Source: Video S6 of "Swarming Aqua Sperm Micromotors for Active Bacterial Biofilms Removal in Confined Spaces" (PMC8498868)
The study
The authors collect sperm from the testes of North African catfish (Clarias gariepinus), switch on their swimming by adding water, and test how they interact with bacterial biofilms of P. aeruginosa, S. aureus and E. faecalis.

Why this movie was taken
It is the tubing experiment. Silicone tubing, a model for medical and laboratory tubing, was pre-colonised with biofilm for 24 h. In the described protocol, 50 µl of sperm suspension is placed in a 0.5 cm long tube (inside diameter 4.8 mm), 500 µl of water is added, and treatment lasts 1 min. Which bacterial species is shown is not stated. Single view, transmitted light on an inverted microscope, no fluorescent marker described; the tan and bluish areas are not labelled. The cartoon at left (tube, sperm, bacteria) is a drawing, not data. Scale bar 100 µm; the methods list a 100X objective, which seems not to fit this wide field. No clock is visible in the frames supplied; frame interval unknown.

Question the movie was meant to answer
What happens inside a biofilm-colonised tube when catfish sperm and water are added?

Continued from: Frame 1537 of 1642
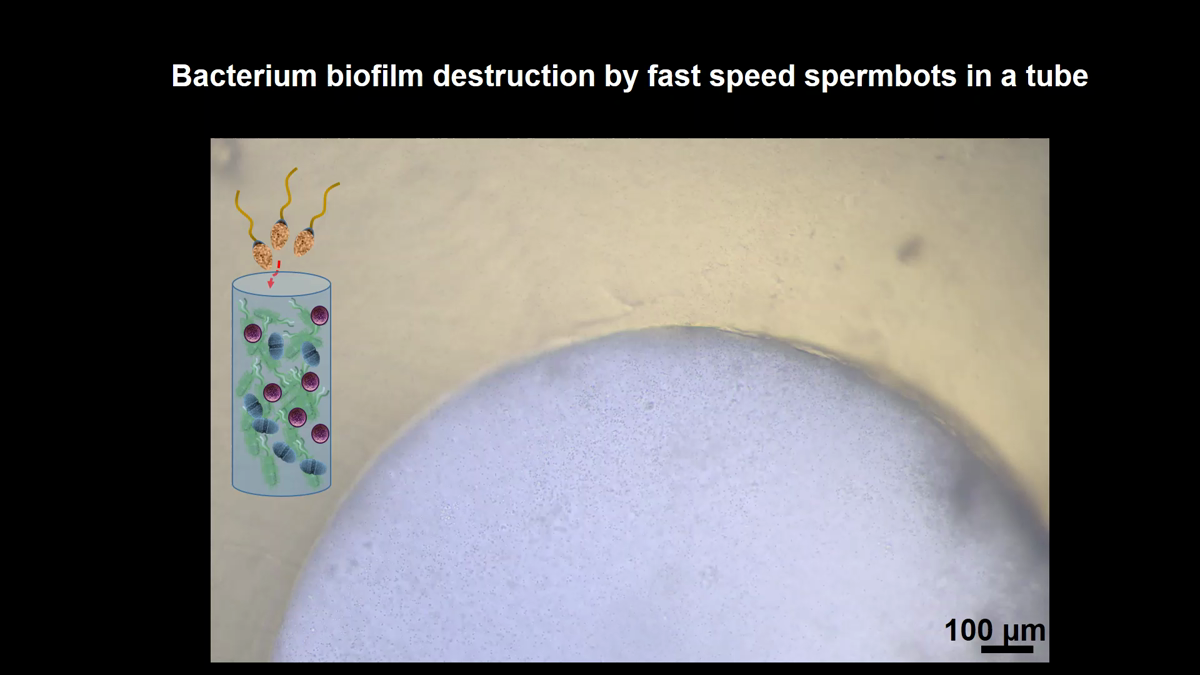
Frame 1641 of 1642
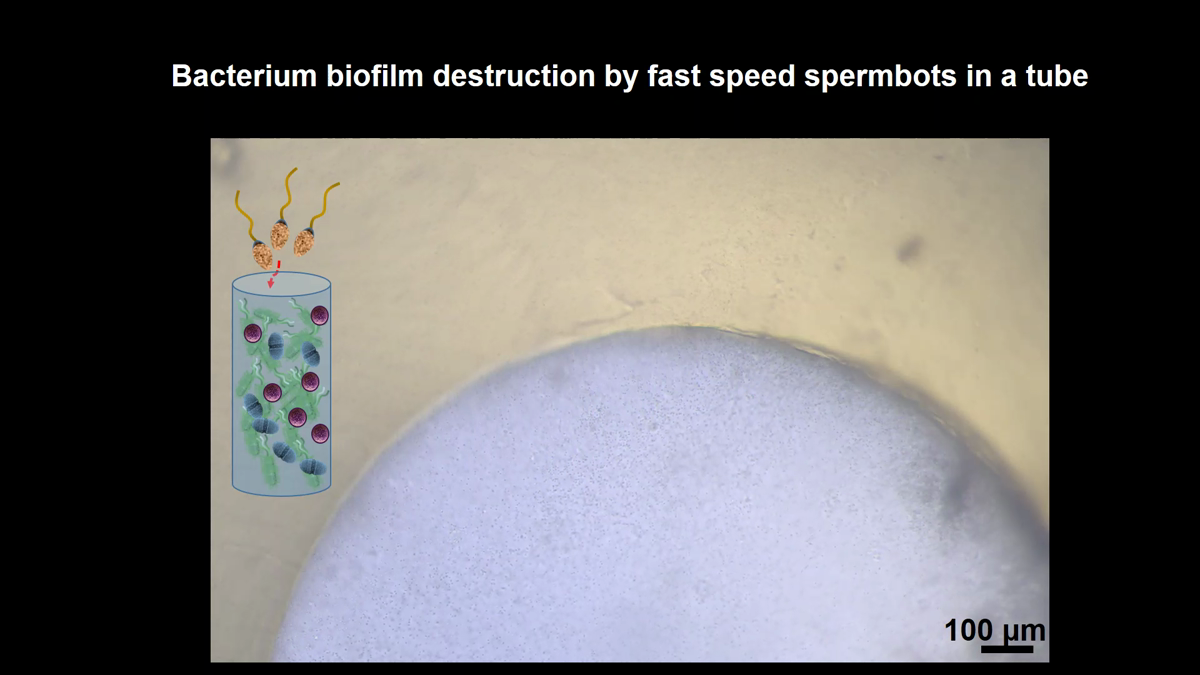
Material beside the shaded wall is being drawn out or coming into view, the strongest hint so far that part of a wall layer may be loosening. The dark body there sharpens and lengthens into a plume, its inner edge advances perhaps 10-15 µm into the lumen, and a granular fringe spreads ahead of it. If this is biofilm, flow or beating flagella may be peeling off matrix-bound bacteria. Because it grew gradually from a soft shade, a dense suspension of sperm and bacteria drawn along the wall into focus would fit equally well, and no break from the lining is resolved.

The slow current persists. Granular groups near this body and the large clump each drift about 27-30 µm away from the wall, roughly 8-9 µm/s if playback is near video rate. Fine specks, probably sperm with bacteria, also thicken along this shoulder and drift inward together, so supply continues.

The ragged lining near the crest still holds. The movie thus ends with particle build-up and possible local loosening. Wholesale biofilm destruction is not shown, and most particles are carried by fluid rather than swimming.

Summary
Biofilm bacteria on silicone are held together and to the wall by secreted matrix. Catfish sperm, activated by water, could shear that matrix with beating flagella and the flow they create, but only while their ATP lasts; freshwater fish sperm are known for short motility (PMC13565002). The movie would last about 55 s at video rate, though the true interval is unknown. The printed scale may also be off, since it implies a bore of about 1.6 mm rather than 4.8 mm.

The lumen begins nearly empty, with a ragged lining that is probably biofilm or cut silicone (frame 1). A loose cloud of particles, probably sperm, appears in mid-lumen within about 30 frames, drifts inward at about 20 µm/s and thins by 129. Granules then collect under the arch and along the left wall, and a clump of about 40 µm comes into view (337). A slow current of about 10 µm/s carries this clump intact for about 390 µm (337-1533). Fine particles build up into a broad band under the crest and left shoulder (1169-1277), then along the opposite shoulder (1533-1641). Beside the shaded wall, a dark layer thickens from about 50 to 120 µm over the whole movie, is obvious by 753, and condenses into a body with a granular fringe (1533-1641). The lining near the crest keeps its outline throughout.

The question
The movie answers this partly. Particles, probably sperm mixed with bacteria, appear in the tube, accumulate inside its wall and are carried inward by slow flow (frames 85, 337, 1277, 1641). Most specks can be followed and share one drift with little scatter, so fast swimming by most of them is not supported; about a tenth or fewer could be swimming unseen. Some biofilm may loosen locally: the dark layer beside the shaded wall is the best candidate, and the clump at 337 a weaker one, but neither is seen leaving the wall. The lining near the crest persists from 1 to 1641, so wholesale destruction is not shown. The title printed on the movie states destruction by fast sperm, but flagella are not resolved, the bacteria are unlabelled, and none of the paper's movies shows a sperm-free tube.

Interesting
1. A clump of about 40 µm stays intact while drifting several hundred micrometres (337-1533). If it is biofilm, its matrix may release whole aggregates that could seed new sites; sperm agglutination is the alternative. Its cohesion is clear, its identity uncertain. Separate stains for sperm DNA, bacteria and matrix, then culture of recovered clumps, would test this.

2. From about 850 onward, fine specks move inward from every visible side while the near-wall region stays supplied. Fluid must therefore rise or sink beside the wall and leave along the axis, a slow circulation. Collective beating could drive it, but so could water addition, evaporation or convection. I am confident of the converging flow, not its cause. Tracer beads with active sperm, immobilised sperm or water alone would separate these.

3. The layer beside the shaded wall thickens steadily and then draws out into a plume (1-1641). It could be biofilm swelling and peeling, or a dense suspension of sperm and bacteria brought along the wall and into focus. My confidence in peeling is low. Confocal time-lapse of labelled biofilm, with the same controls, would show whether it was attached and whether beating sperm are needed.

